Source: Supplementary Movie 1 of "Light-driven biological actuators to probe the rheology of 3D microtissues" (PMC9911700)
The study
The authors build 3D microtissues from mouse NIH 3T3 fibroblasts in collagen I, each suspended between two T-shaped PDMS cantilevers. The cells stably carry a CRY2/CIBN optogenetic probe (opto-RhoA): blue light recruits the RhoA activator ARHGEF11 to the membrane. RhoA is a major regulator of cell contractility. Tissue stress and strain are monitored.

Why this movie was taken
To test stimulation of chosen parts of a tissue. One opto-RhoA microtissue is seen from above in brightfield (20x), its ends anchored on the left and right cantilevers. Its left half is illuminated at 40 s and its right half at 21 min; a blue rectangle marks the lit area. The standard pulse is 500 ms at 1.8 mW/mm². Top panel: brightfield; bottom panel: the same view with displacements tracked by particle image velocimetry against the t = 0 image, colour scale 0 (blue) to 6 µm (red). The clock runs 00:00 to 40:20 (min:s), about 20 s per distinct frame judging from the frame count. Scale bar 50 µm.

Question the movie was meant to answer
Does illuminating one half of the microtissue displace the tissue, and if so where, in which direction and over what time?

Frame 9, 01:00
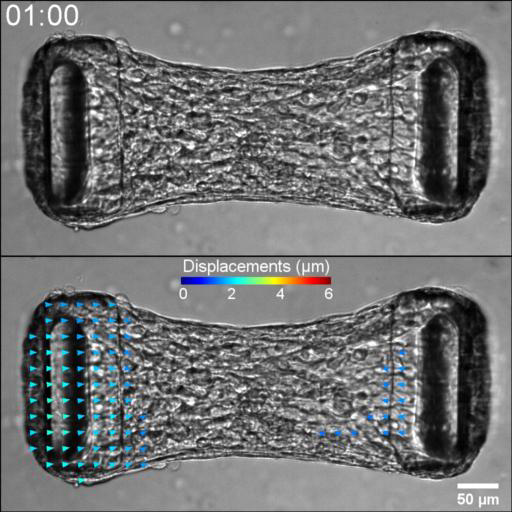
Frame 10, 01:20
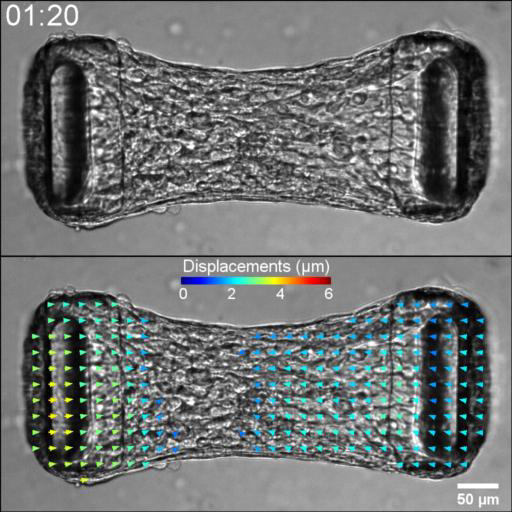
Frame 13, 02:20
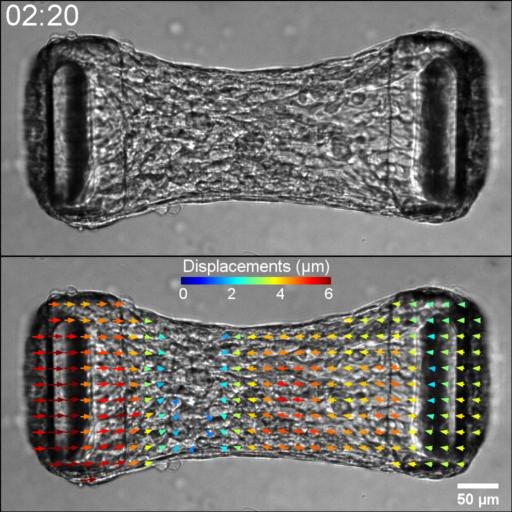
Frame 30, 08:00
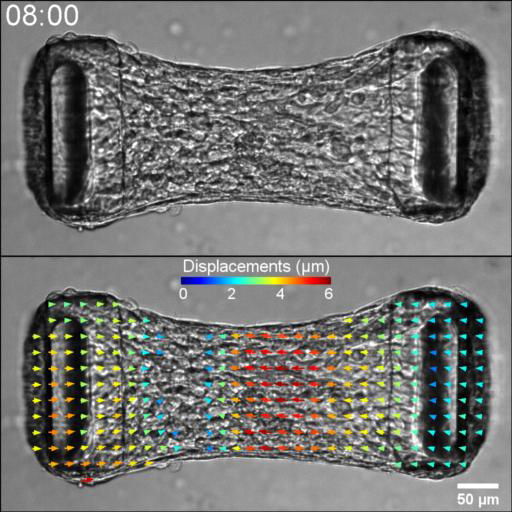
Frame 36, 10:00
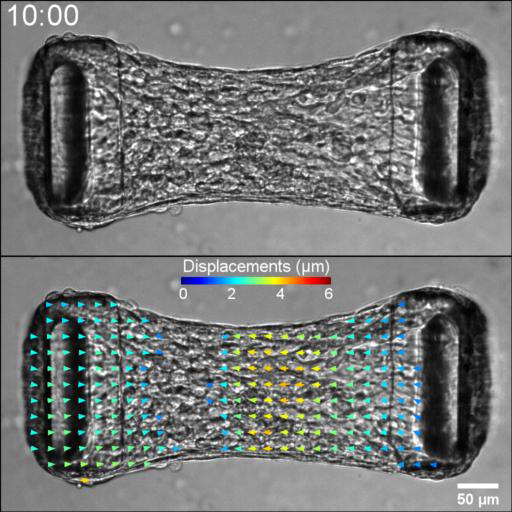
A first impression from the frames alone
Large load-stretch hysteresis in the unlit half: at similar cap deflection it is several times more stretched during unloading than during loading. In the second response, combined cap deflection is about 6 µm both at 22:00 (rising) and at 29:00 (falling). The unlit half is stretched by only about 0.5% in the first case and about 2.4% in the second. The first response repeats this on the other half: it moves nearly as a block at 01:20 but keeps about 2% stretch at 08:00 under a similar load. Tissue near the waist also peaks 1-2 min after the caps. The unlit half therefore behaves like a strongly delayed viscoelastic element with a time scale of minutes, not an elastic rod. Alternatives are that stretch lowers tone in unlit cells (fluidisation), or that stray light makes them contract briefly and hides early stretch. The motion is seen; the mechanism is inferred.

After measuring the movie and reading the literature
Unlit half stretches late: hysteresis already in paper
When one half of a small engineered tissue is made to contract with light, the other half stretches slowly and stays stretched as the pull fades, a delayed, viscoelastic behaviour that the paper itself measures, plots and models.

When half of a fibroblast microtissue is told by light to contract, it shortens, bends both cantilevers and pulls on its unlit half. The first reader saw that the unlit half is far more stretched while the pull fades than while it builds. That is real, and it is in the paper.

Seen. Re-tracking the raw brightfield image gives unlit stretch of 0.31±0.06% at 22:00 under 6.06 µm of summed cap deflection, and 2.17±0.09% at 28:20 under 6.03 µm. With the halves exchanged, 0.13% on the way up becomes 1.80% on the way down at 70% of peak load. Load peaks first, lit-half compression about a minute later, unlit stretch about 140-150 s after load, in 2 of 2 responses. Waist tissue peaks 53 and 75 s after the unlit-side cap, nearer one minute than two. Because the loop changes sides with the light, fixed differences between the ends cannot explain it. Counting Movies 4 and 5, the loop has the same sign in 9 of 9 unlit regions from 3 tissues, also after drift correction; 8 of 9 exceed twice their error in each analysis, and the 20 µm band is marginal.

Not tested. Force is not calibrated here, and no movie has a drug or a probe-free half, so cause and passivity are inferred. A delayed element describes the main movie and Movie 4 much better than an elastic rod, but improves Movie 5 only modestly in three regions and fails in one. Also against a purely passive rod, the first frame after light shows slight shortening under rising tension in 3 of 9 regions even 45-130 µm from the lit edge; one region shows clear stretch instead and five neither. Scattered light, cells crossing the edge, the tracking window or focus could do this. Softening of unlit cells cannot be excluded.

Already known. The paper plots this loop for 22 tissues (Fig. 3e), gives a 200 ± 64 s delay between maximum stress and stretch, calls the curves hysteretic, fits three standard models and uses stimulated width to argue against fluid flow. Supp. Figs 3-5 follow the delay across springs, collagen, light dose and repeats. Slow relaxation and recovery under external stretch was described earlier in similar microtissues (PMC7500532).

What is left is a caution, that the earliest part of the loop may contain some activation outside the rectangle. The observation is confirmed; the viscoelastic interpretation is right in its main line, and the reader's stray-light alternative remains open as a minor part.

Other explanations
1. Activation beyond the lit edge (scattered light, cells spanning the edge, finite tracking window) masking early stretch: about 0.6 as a minor part, 0.15 as main cause. For: early shortening, 3 of 9 regions even at 45-130 µm and response 1 with the wider window (-0.18±0.05); the turning point between shortening and stretching lies outside the lit edge and moves towards it in 5 of 9 regions (e.g. 61 to 33 µm, response 1; 91 to 13 µm, response 2; 67 to 38 µm, Movie 5 100 µm right); the shift is small in the 20 and 50 µm bands and turns back by 600 s in two of them (polynomial fit, first points limited by the fit range). Against: the loop holds in 9 of 9 far windows; no shortening in 6 of 9; the left/right difference within one tissue in Movie 5 fits focus or tilt as well as light spill.
2. Stretch lowers tone of unlit cells (fluidisation): about 0.2 as contributor, not separable here. Supp. Fig. 5 shows no change in E or delay over six stimulations, which speaks against lasting but not against reversible softening. The growth of delay with light dose in Supp. Fig. 4 is not expected of a simple linear passive element and leaves room for this.
3. Poroelastic flow: about 0.05; the paper rejects it because delay does not change with stimulated width.
4. Focus, drift, PIV saturation: about 0.03; 9 of 9 survive drift correction, and the effect changes sides with the light.
5. Cap slip or tilt: about 0.05; slipping tissues were excluded by the authors, not tested here.

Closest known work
PMC9911700 (source, opened): same phenomenon, system and analysis, n = 22. Left over: only the exchange of the loop between halves of one tissue, and the early-shortening caveat. PMC7500532 (opened in part; Walker 2020): similar 3D microtissues stretched by vacuum, stretched-exponential relaxation and recovery, blebbistatin shortens recovery time by 27 ± 8%; differs by external length steps instead of an internal light-driven pull. Seen as search openings only, not read: PMC10511242 (optogenetic sender/receiver epithelial doublets, a lead for active responses of unlit cells) and PMC13507329 (viscoelastic model of optogenetic cell layers).

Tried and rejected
Elastic rod: rejected in the main movie and Movie 4. Adding an instantaneous term gives small positive coefficients in Movie 1 (0.10, 0.12) but negative ones in Movie 4 (-0.41) and the 100 µm band (-0.83, -0.77): no consistent size of leak. Movie 5, 50 µm band, left: Kelvin-Voigt fit diverged (tau 1 s), discarded as a fit but kept in the counts. Near-edge windows in a check returned nan in several cases (too few grid points). My earlier statement that shortening is confined to the lit edge is withdrawn: 3 of 9 far windows show it. First call failed on a missing module.

